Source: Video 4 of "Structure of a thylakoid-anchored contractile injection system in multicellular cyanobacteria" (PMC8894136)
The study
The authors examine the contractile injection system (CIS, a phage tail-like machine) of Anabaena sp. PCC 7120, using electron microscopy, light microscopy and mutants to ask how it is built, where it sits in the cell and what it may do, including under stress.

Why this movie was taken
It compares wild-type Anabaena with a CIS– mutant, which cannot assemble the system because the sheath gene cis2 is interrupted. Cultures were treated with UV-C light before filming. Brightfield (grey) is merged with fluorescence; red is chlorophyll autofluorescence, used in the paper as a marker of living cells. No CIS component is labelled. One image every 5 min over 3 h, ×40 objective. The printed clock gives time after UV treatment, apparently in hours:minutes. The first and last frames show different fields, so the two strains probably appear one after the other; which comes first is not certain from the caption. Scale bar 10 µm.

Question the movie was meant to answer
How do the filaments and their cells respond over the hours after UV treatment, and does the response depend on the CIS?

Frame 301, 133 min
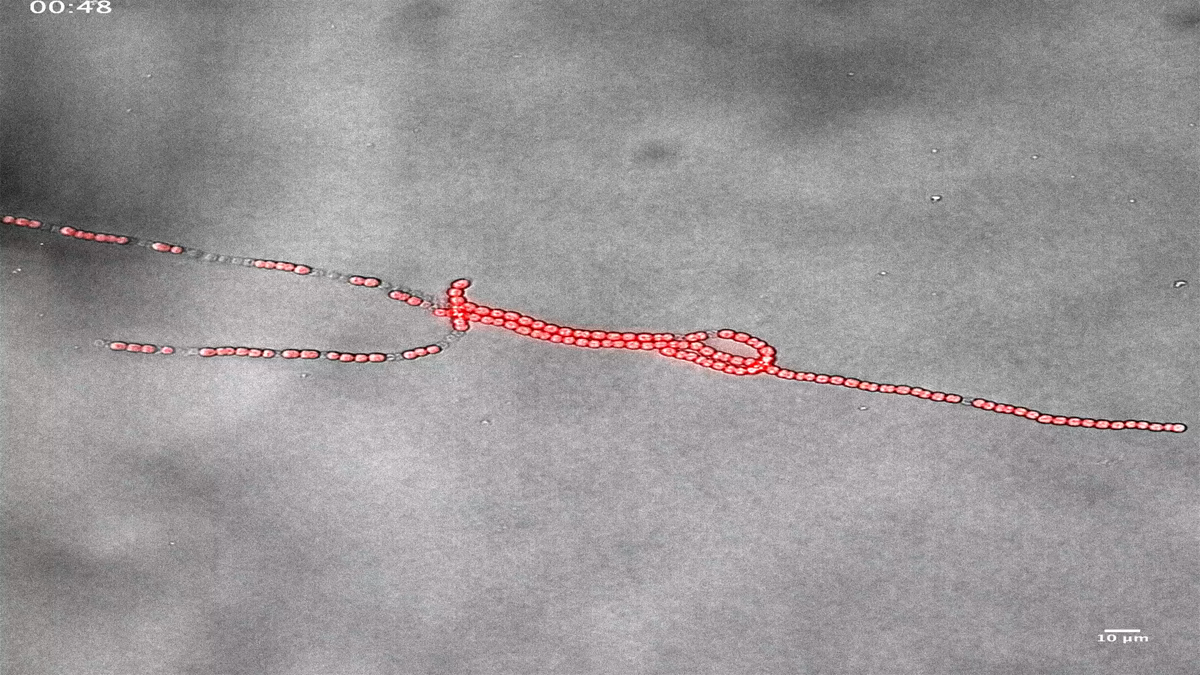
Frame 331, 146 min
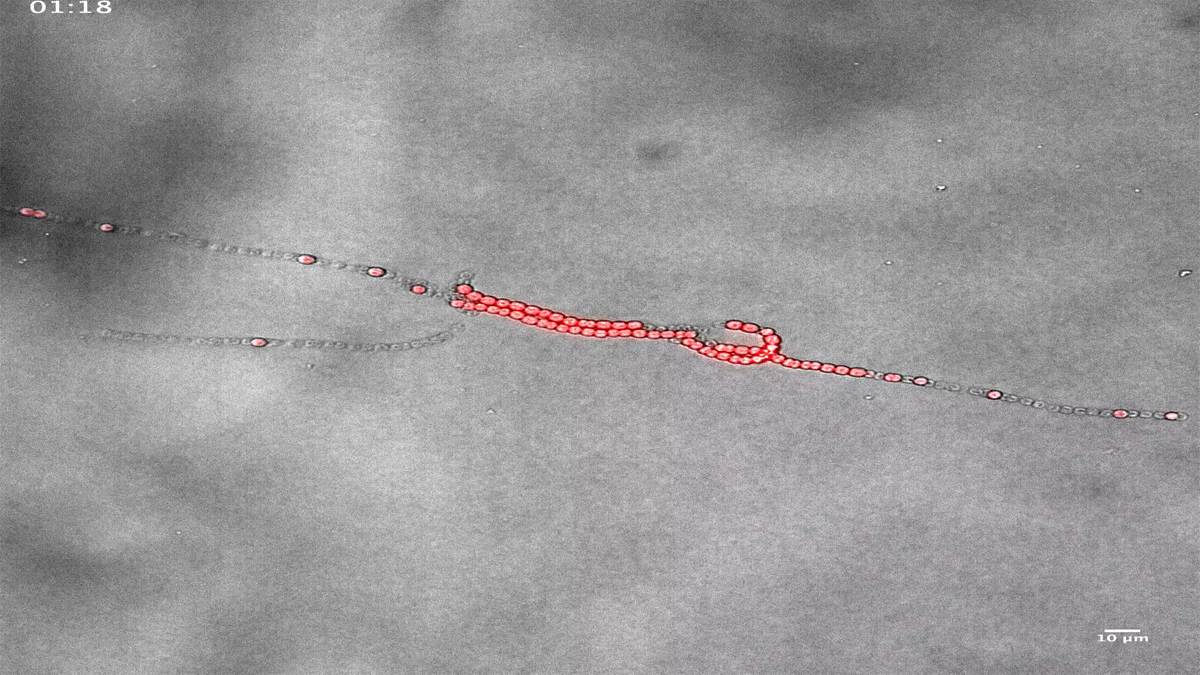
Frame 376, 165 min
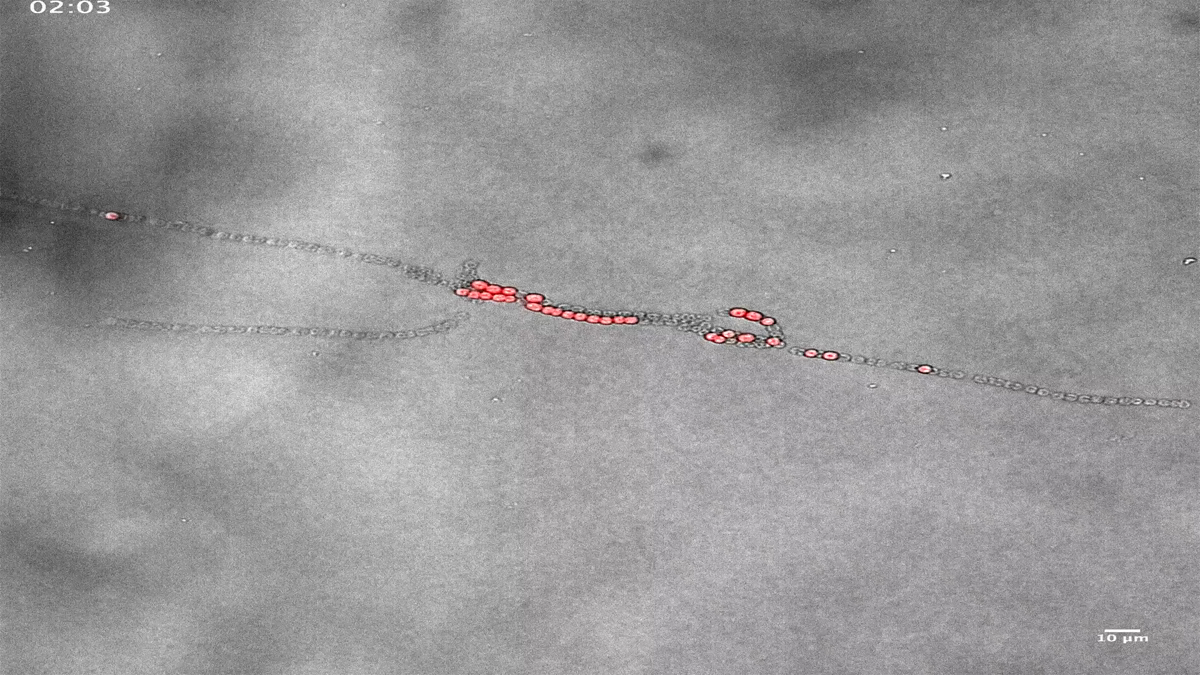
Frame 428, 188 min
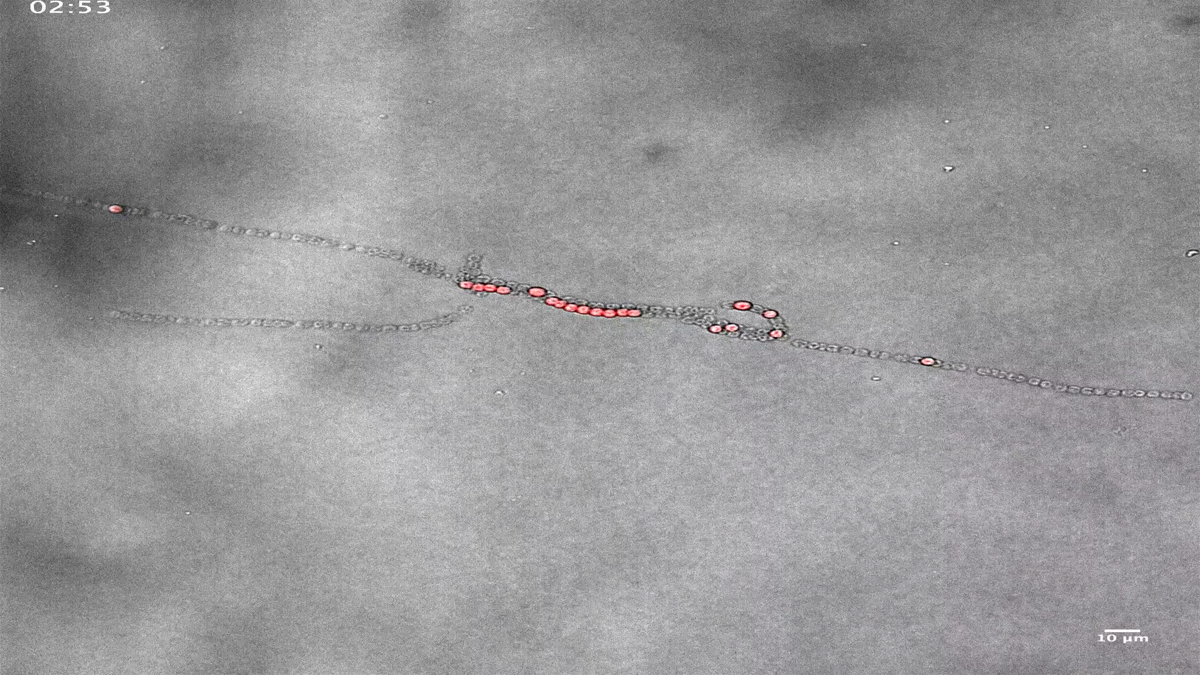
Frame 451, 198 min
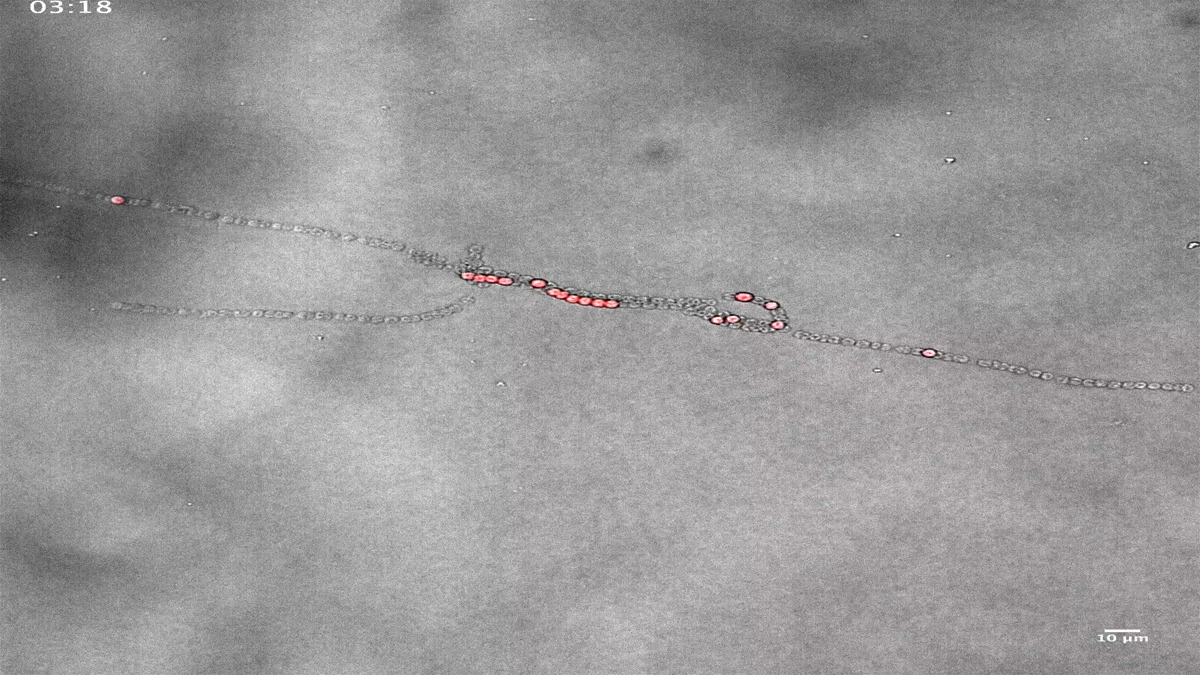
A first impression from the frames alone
The strain without a functional CIS lyses earlier and more completely than wild type. Frames: the mutant's first cell empties by 33 min after UV and most single arms are ghosts by 1 h 18 min. The wild type has no clear death until 50 min and still has more than half its pigmented area at 2 h 50 min. A system proposed to promote stress lysis would predict the opposite order. Inference: CIS contraction is not needed for collapse. The CIS, or an indirect effect of interrupting cis2, might delay death, but unequal UV dose or culture state explains one field per strain equally well.

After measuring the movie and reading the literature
Mutant filaments died sooner; cause is untested
In this one movie, 78 of 110 cells on free arms of the Anabaena strain without its injection machine had lost their pigment 80 minutes after UV, against 10 of 119 in the normal strain, but with one field per strain and fast death in one normal filament and one other machine-bearing filament, the missing machine cannot be named as the cause.

The tests that would show whether the injection system (CIS) affects the timing of death - replicate fields, both strains irradiated together, complementation of cis2 - cannot be run on these files. What follows is one field per strain.

After UV-C, Anabaena cells collapse one by one, losing red chlorophyll and leaving pale ghosts. The first reader saw this happen earlier in the CIS- strain, and that is correct. On free, non-overlapping arms, about 78 of 110 CIS- cells had lost their pigment by 80 min, against 10 of 119 wild-type cells; median loss along these arms was 63 and 185 min. Whole-field masks give the same order at three thresholds. First gaps appear at 33 and 50 min. Ghosts in brightfield show real collapse. 'More completely' is weaker: 12% and 25% of the area is left, with wild type still falling.

What it means is less clear. Mutant cells make ghosts, so the CIS is not required for collapse; the paper says so. Whether the CIS delays collapse is untested. Against that idea, all 10 early wild-type losses lie in one filament, which died at 70-75 min beside neighbours lasting 165 min or more. The CIS-bearing filament of Supplementary Video 2 begins to die at about 53 min and keeps 36-65% of its signal at 75 min, depending on the measure, though its microscope and strain differ. Much of the mutant's own paired stretch and loop survived to the end. UV exposure was 6-8 min, time-lapse imaging was not randomized, and in peer review the authors state that their data suggested death is independent of the CIS, without showing whether timing was scored.

One result goes against my reading: restricting the count to free arms made the difference larger, with all three mutant arms fast and a single fast wild-type filament. Chance among filaments in one dish would not readily give this, so a difference between samples or strains is needed. I put sample-level variation at about 70%, an indirect strain effect at 18%, a protective CIS at 8% and an imaging or mounting effect at 4%.

The nearest paper I opened finds the reverse in S. coelicolor: CIS mutants die less after UV, with replicates. The paper's only reported CIS phenotype in ghosts is structural. I found no Anabaena CIS mutant survival curve in print; what is left as new is an unreplicated timing difference.

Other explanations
A. A working CIS delays UV-induced collapse: about 8%. For: 78/110 against 10/119 free-arm cells lost by 80 min; S. lividans without CIS-like particles is more sensitive to osmotic stress. Against: wild-type filament D; Video 2; authors' statement; S. coelicolor goes the other way after UV.
B. Indirect strain effect (pRL277 insertion, polar effects, antibiotic culture, growth state of that strain): about 18%. For: the same counts; single-crossover insertion, and no complementation in the sections read. Against: no second CIS- sample; Video 2 shows fast death also occurs with CIS present.
C. Imaging or display artefact: about 4%. Held frames, drift, threshold and search window checked; brightfield ghosts confirm collapse. Field-specific light or mounting stress was not tested.
D. Filament arrangement: a contributor at most. The CIS- paired stretch and loop outlast its arms, but comparing only free arms widens the gap, so arrangement does not produce it.

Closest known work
Nearest: PMC10066040 (opened). S. coelicolor CIS null and non-contractile mutants die less than wild type after nisin, CCCP or 10 min UV, three biological replicates. Same kind of test, opposite direction.
PMC8894136 (source, opened): ghosting in both strains; membrane integrity but no timing comparison found.
PMC10020575 (opened): S. coelicolor CIS mutants have less hyphal death during development; no UV time course in the passages read.
PMC10286715 (opened): S. lividans without CIS-like particles is more sensitive to osmotic stress (extracellular DNA, P = 0.0757). Same direction, different organism and stress.
PMC9415839 (opened): review of cyanobacterial cell death; no match for CIS or ghost cells.
PMC12237407: seen in a listing only.
Six searches gave no Anabaena CIS mutant survival curve. Left as new: only an unreplicated timing difference in one published movie.

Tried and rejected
Whole-frame red area: replaced by registered masks and paths because of drift and brightening. Display threshold or search window as cause: rejected. Bundle overlap as cause: rejected, since free arms alone widen the gap, against my first reading. The first path for the lower part of filament D crossed a living filament and gave 100 min; the re-traced clean part gives 75 min. My first label 'artefact' is withdrawn: the difference is real in these fields and no artefact was demonstrated. A per-cell significance test was not done, as cells within a filament are not independent. Held frames were not used as time points. The first peer-review search found nothing; shorter terms did.

